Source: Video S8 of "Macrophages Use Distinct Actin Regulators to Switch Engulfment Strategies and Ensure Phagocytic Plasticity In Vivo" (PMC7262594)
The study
The authors film macrophages in living Drosophila embryos, using mutants of actin regulators and injected dyes, to test how these cells take up dead cells and other debris in the tissue.

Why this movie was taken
To see the space around macrophages while they deal with apoptotic corpses. Wild-type stage 12 embryos, ventral side, where macrophages disperse between the epithelium and the developing CNS. Macrophages express LifeAct-GFP (F-actin, green). Rhodamine B dextran, 70 kDa (red), was injected to fill the interstitial space, so more red means more open space. Co-injected Annexin V-Alexa Fluor 647 (white) labels apoptotic corpses. Two rows show two separate examples; columns are green, red, white and merge. Arrows, if they appear, were added by the authors. Spinning disc confocal, maximum projections (20 slices, 0.5 µm apart), one image every 30 s; the printed clock runs 00:00 to 08:00 (min:s). Scale bar: 10 µm, as stated for the other videos and the figure.

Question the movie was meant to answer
Is the way a macrophage takes up a corpse related to how much open space surrounds it?

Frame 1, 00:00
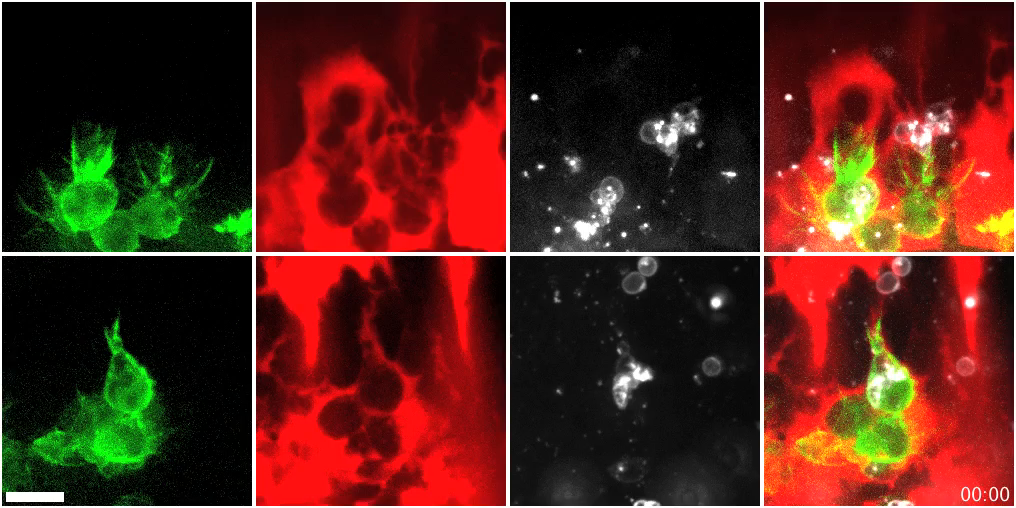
Drosophila macrophages (hemocytes) spread through the stage 12 embryo along fluid-filled gaps between the ventral epithelium and the developing CNS, clearing dying cells as they go. A corpse exposes phosphatidylserine, which Annexin V binds. From other work, receptors such as Draper recognise corpses, and actin remodelling then extends membrane around them and draws them in (PMC5742343). The dextran is too large to cross intact membranes readily, so it fills the interstitial space and leaves cells as dark shapes. The experiment asks whether the room around a macrophage relates to how its actin protrusions capture a corpse.

The two examples start with different protrusions in different surroundings. In the upper one, a rounded macrophage with open, dextran-rich space on its flank spreads a faint lamellar fan about 15–17 µm wide, stiffened by spiky F-actin bundles. The central bundle just reaches an Annexin V-positive cluster ahead, where dextran is reduced to a fine mesh between packed cells. Its neighbour, whose spikes point in several directions, overlaps other corpse material. In the lower one, the leading macrophage has no such fan: it tapers into a forked process only 3–4 µm wide between closely packed cells, while others crowd behind it in more open space. Annexin V material overlaps the leader's body, probably held or already engulfed, though a projection cannot separate inside from above or below.

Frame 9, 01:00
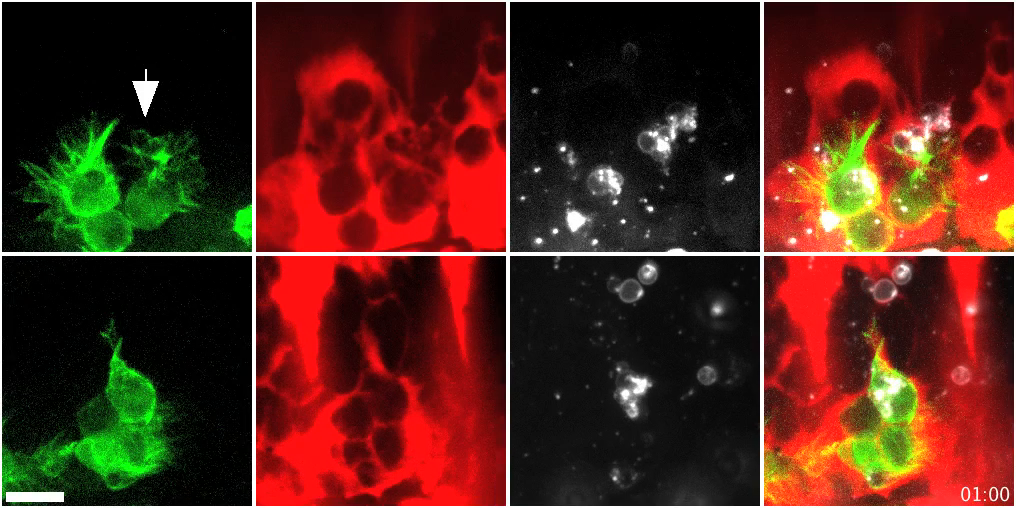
The upper-example macrophage grips its corpse with the front of its lamellar fan while its cell body stays behind. F-actin now covers about a third of the Annexin V-positive cluster, against about a twentieth at the start. A faint actin ring around one corpse at 00:30 has developed into a branched array with a bright focus and fine loops (arrow). The fan is still about 15 µm wide, with actin bundles splayed through it, so the loops look like phagocytic cups forming within a lamellipodium. Branched, Arp2/3-driven actin is a likely builder here: in a companion movie from this study, an Arp3 reporter marks cups formed in such fans. The corpse lies where dextran is a thin mesh, although open space remains on the cell's flank. Its neighbour keeps extending long spikes, while Annexin V material overlapping its body now looks rounder, consistent with a phagosome.

In the lower example, the leader's forked tip narrows to a single process, then branches again without the body advancing. This suggests probing along the dextran-filled seam between packed cells, which has become more distinct ahead of the body. The tip still falls short of the ring-shaped corpses farther ahead.

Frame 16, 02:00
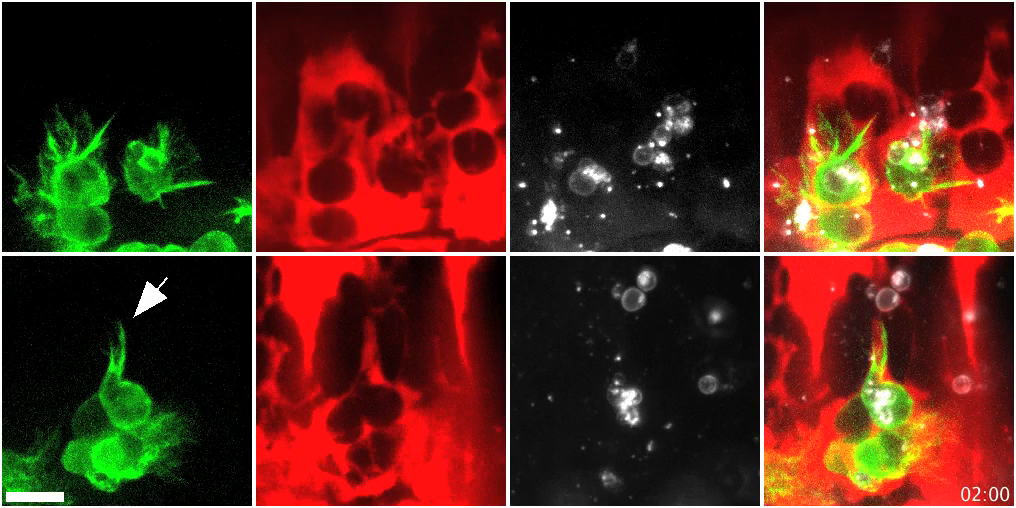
The upper macrophage is closing the gap to its captured corpse, mainly by bringing its body forward. Its actin first resolves into clear loops ahead of the body. Within another 30 s the body has advanced roughly 3–4 µm, with dextran filling in behind it, and the loops sit against its front. Rounded Annexin V-positive pieces lie within these loops and are drawn back slightly, while other corpse material stays ahead. This supports phagocytic cups formed in the front of the fan and then drawn together with the cell, probably by adhesion and contractile actin; cup sealing is unresolved. The fan itself now survives mainly on one side, in front of a long spike. Round, unlabelled cells have appeared in the formerly open space on that flank, excluding dextran, so the macrophage's surroundings are becoming more crowded.

In the lower example, the branched tip is replaced by a more continuous, two-stranded process along the dextran seam (arrow). Its gap to the corpse pair shrinks slightly without contact. The corpses shift in step with a distant one, so tissue drift, rather than pulling, explains their motion.

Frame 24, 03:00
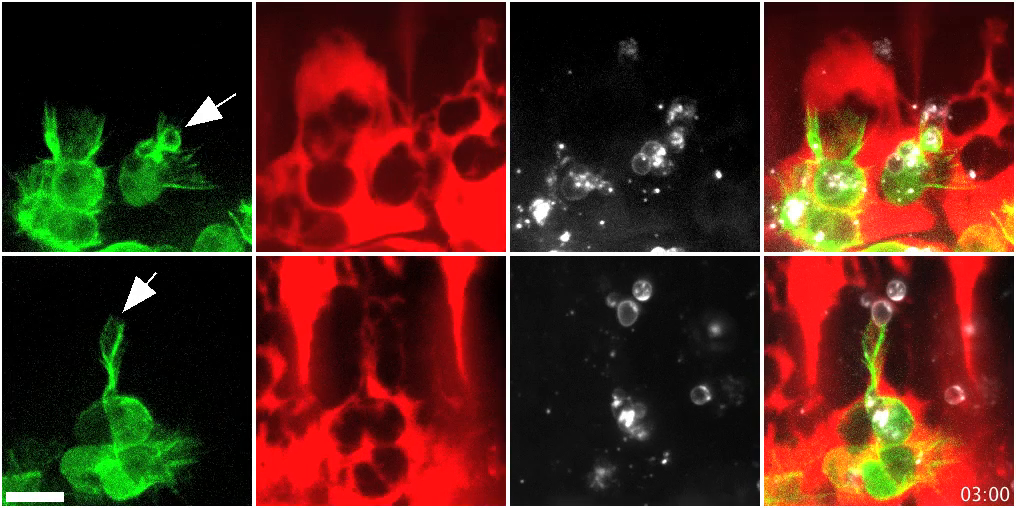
The upper macrophage is taking on the next corpse piece before finishing with the first. At 02:30 actin bundles splay from its front beside what is left of the fan. By 03:00 a distinct F-actin ring surrounds an Annexin V-positive piece (arrow), joined by a bright actin bridge to the loops nearer the body. This suggests a new phagocytic cup on a short stalk, though sealing cannot be judged. The rest of the fan has thinned to a few side spikes, so the cell's effort is becoming concentrated on the corpse side. The body's earlier advance does not continue: it rounds and settles back slightly as dextran brightens around it. The neighbour's spikes are reorganised into a broad fan edged by two strong actin bundles.

In the lower example, the leader's process lengthens and thins through the tight seam until its split, cup-like tip meets the nearer corpse, which has become oval. The cell bodies and corpses drift together, so the process has grown roughly 3 µm relative to the tissue. Polymerisation along the seam probably drives this reach; contact may deform the corpse, but engulfment is not yet visible.

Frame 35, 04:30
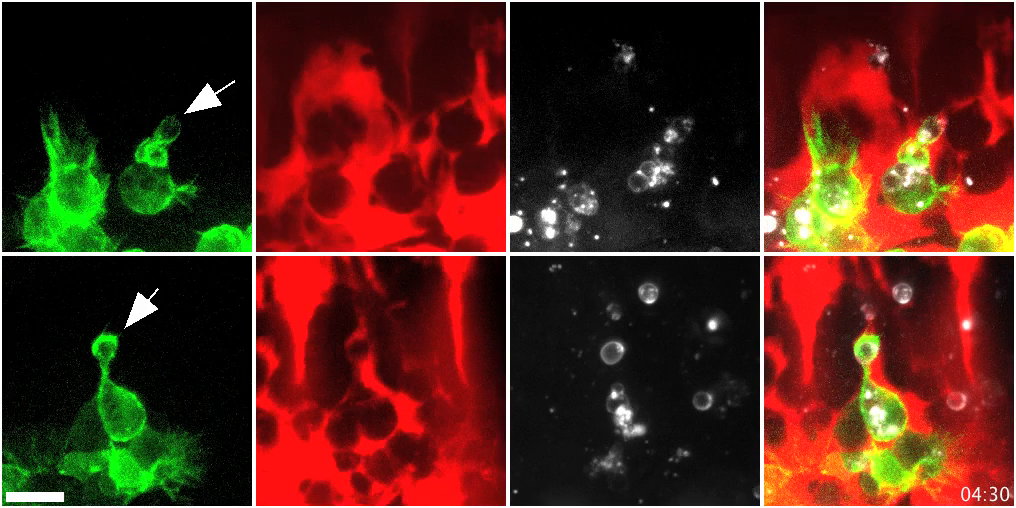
The lower macrophage has captured its corpse at the end of the long process and is hauling it back. The pull starts before the ring is complete: by 03:30, with actin only flanking the corpse, it has already parted about 2 µm from its former partner. The cup-like tip then closes into an F-actin ring by 04:00, and the corpse becomes rounder. Over the whole interval it moves about 7 µm away from the partner, which barely shifts, so this is active retrieval at roughly 5 µm/min rather than tissue drift. The stalk shortens while the macrophage's body becomes teardrop-shaped, suggesting tension between cup and body. Actomyosin contraction probably drives the pull, while actin thickens on the cup's far side, perhaps as it squeezes shut. Dextran brightens beside the stalk and around the captured corpse, so the seam seems to have opened locally, although dextran away from the cell brightens somewhat too.

The upper macrophage continues serial capture: its previous ring settles beside another loop near the body, while a fainter actin sheath forms around the next corpse piece (arrow). Its fan is now gone and its side spikes are short, leaving a protrusion about 8 µm wide that ends in the cup, in place of the broad front it began with. Unlabelled cells have meanwhile filled more of the flank. Complete sealing remains unresolved in both cells.

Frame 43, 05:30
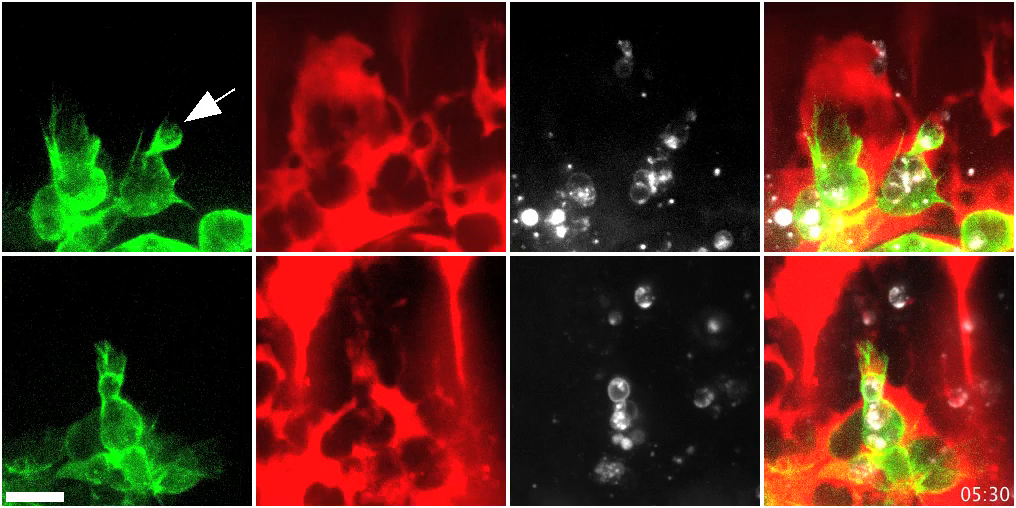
The lower macrophage completes its haul, bringing the corpse back against its cell body. The Annexin V-positive corpse travels about 6 µm toward the body while its former partner barely shifts. The body itself does not advance, so cargo retrieval closes the gap. The long stalk is gone, and the corpse's F-actin ring sits directly on the cell front, in line with material probably taken earlier. By 05:00 the cell has also sent a spiky actin fan past the corpse into the seam just vacated. New polymerisation at the tip therefore accompanies retraction of the cargo, perhaps as probing for the next corpse. Dextran ahead becomes patchy and dimmer, as if the opened seam is closing again.

The upper macrophage absorbs its nearer loops into a body now drawn out toward the remaining cup (arrow). That material overlaps the body without distinct actin rings, consistent with actin disassembly after internalisation. The distal cup gains actin, especially at its base, and stays on a short stalk outlined by dextran.

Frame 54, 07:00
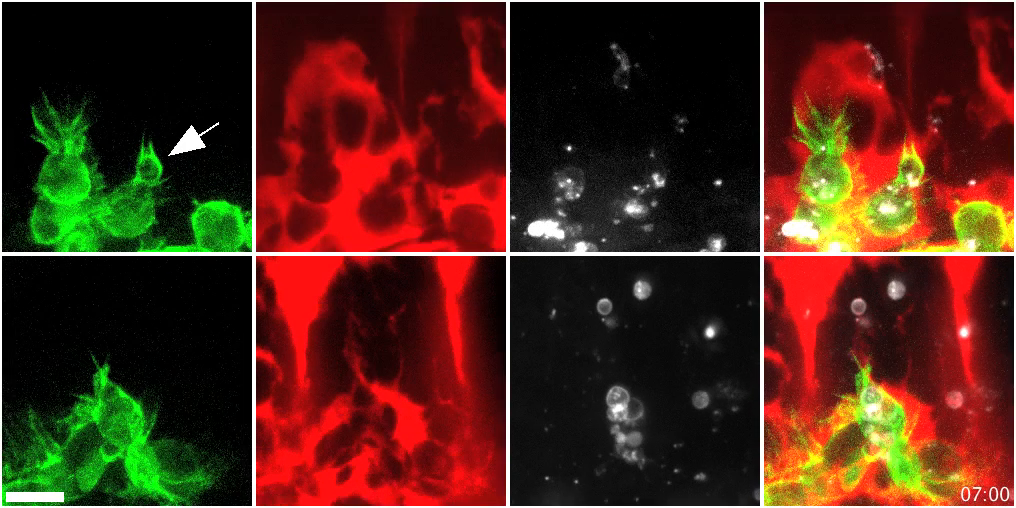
The upper macrophage now hauls in its remaining cup, as the lower one did earlier. The body withdraws roughly 5–6 µm into dextran-rich space and the cup follows slightly farther, until the stalk is gone and the cup sits on the cell front. A macrophage to its side barely moves, so this is not general drift, and Annexin V-positive material left ahead moves much less. F-actin first thickens on the cup's far side, then thins to a ring bearing new distal spikes. Actomyosin pulling and cup closure probably underlie this, with fresh polymerisation resuming the search. A fine link to that macrophage, seen at 06:00, disappears as the body withdraws, so contact repulsion could contribute; colliding hemocytes are known to repel each other this way (PMC4398973).

In the lower example, the corpse's F-actin ring is already indistinct at 06:00 and its Annexin V signal overlaps the body, consistent with internalisation and actin disassembly. The forward fan shrinks to a short tuft of spikes at the mouth of the narrow seam, while macrophages behind extend more spikes. A distant corpse brightens into a ring, through new labelling or movement into view.

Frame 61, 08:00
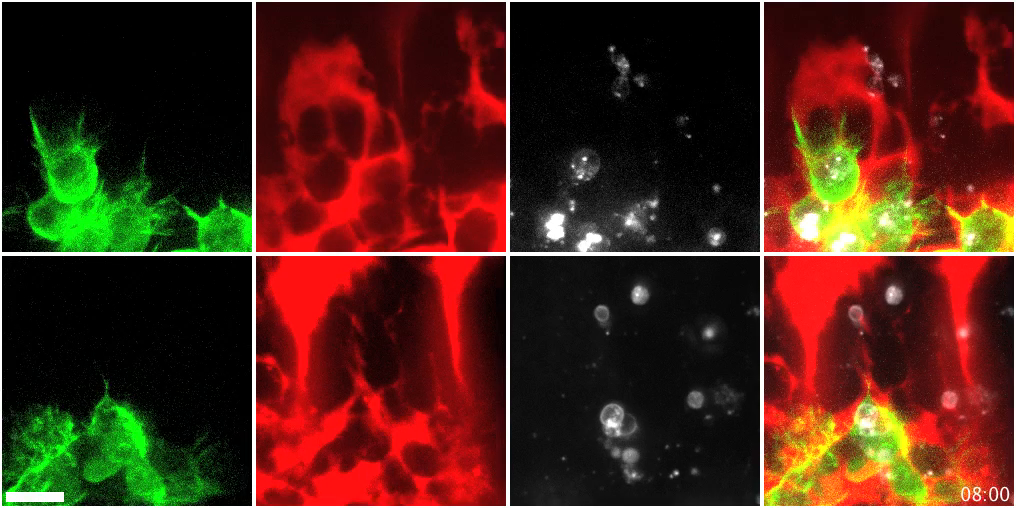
The upper macrophage now takes the retrieved cup into its body. The F-actin ring narrows and distorts by 07:30, and by 08:00 it is gone. Scattered Annexin V-positive pieces overlap the body, which has spread into a spiky outline with one fine process still pointing ahead. This fits internalisation followed by actin disassembly, as in the lower example, but cup collapse without complete uptake cannot be excluded. Dextran dims where the cup stood, so the space has probably closed or been reoccupied by an unlabelled cell. The neighbour reduces its fan to a few long spikes, while its Annexin V-positive compartment stays inside the cell outline.

In the lower example, the leader withdraws about 2–3 µm relative to the distant corpses, carrying round Annexin V-positive compartments, probably phagosomes, and leaving one thin spike at the seam.

The lower example links a tight seam to capture on a narrow stalk. The upper one first formed cups in a broad fan with open space at its flank, then used a stalked cup after the flank had filled with cells. This fits the mode of capture following the available room, but two cells make it an association.

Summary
Macrophages clear dying cells by extending actin-rich protrusions to corpses, forming phagocytic cups and bringing the cargo into the cell. The two examples use different protrusions. The upper macrophage begins with a lamellar fan 15–17 µm wide, beside open dextran-rich space, and by 01:00 forms loops on Annexin V-positive pieces in the fan's front. Its body advances 3–4 µm by 02:00. Unlabelled cells then fill its flank, the fan is gone by 04:30, and further cups form on a narrower, stalked protrusion. By 07:00 it has drawn the remaining cup to its front, and by 08:00 that ring is gone. The lower macrophage extends a 3–5 µm wide process along a tight seam and touches a corpse near 03:00. It begins pulling by 03:30, before an F-actin ring is complete at 04:00. The corpse reaches the body by 05:30, hauled at about 5–6 µm/min, and its ring is indistinct by 06:00. Arp2/3-driven branching probably builds the fan and its cups. The stalked cup may rely more on unbranched filament bundles: in a companion movie of a spiky macrophage with no lamellar fan, a ring still forms on a thin filament and is drawn in. Actomyosin probably pulls the cargo, though neither was labelled. Cup sealing was never resolved.

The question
The movie answers it partly. In the tight seam of the lower example, dextran is only a thin line, and capture uses a narrow process and stalked cup with the body left behind. In the upper example, with more open space at its flank, the first cups form in a broad lamellar fan close to an advancing body. Later cups are stalked, after bright dextran on that flank has fallen from about two thirds of the area to a quarter (00:00 to 04:30). The pattern fits room favouring lamellar capture and confinement favouring narrow, filopodium-like capture. However, dextran immediately around the upper protrusion changes little over that time, and its corpses lie in packed tissue throughout. There are only two examples, corpse distance varies along with space, and projections blur local gap size, so causation is untested.

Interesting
1. The lower macrophage sends a spiky actin fan past its corpse while hauling it in (05:00–05:30). Retrieval and searching may run at once, with polymerisation and contraction separated within one protrusion. The overlap is clear; the mechanism is a guess. Imaging myosin II and Arp2/3 or Ena reporters together, then perturbing each, would test it.

2. The seam brightens with dextran around the stalk and captured corpse at 04:30, then becomes patchy by 05:30. Macrophages may wedge tissue open briefly, which could ease later passage. Confidence is modest, since dextran away from the cell also brightens, by a little over half as much, and drift in depth could contribute. Volumetric imaging with labelled neighbouring membranes, and laser-cutting the stalk, would test this.

3. The upper macrophage appears to switch from fan to stalked cup within about four minutes, while unlabelled cells crowd its flank. One cell may therefore change its mode of capture as its surroundings change. The fan's loss is clear, but actin drawn into the cups could explain it equally well. Following many cells with dextran, and opening or squeezing the space locally, would separate these.

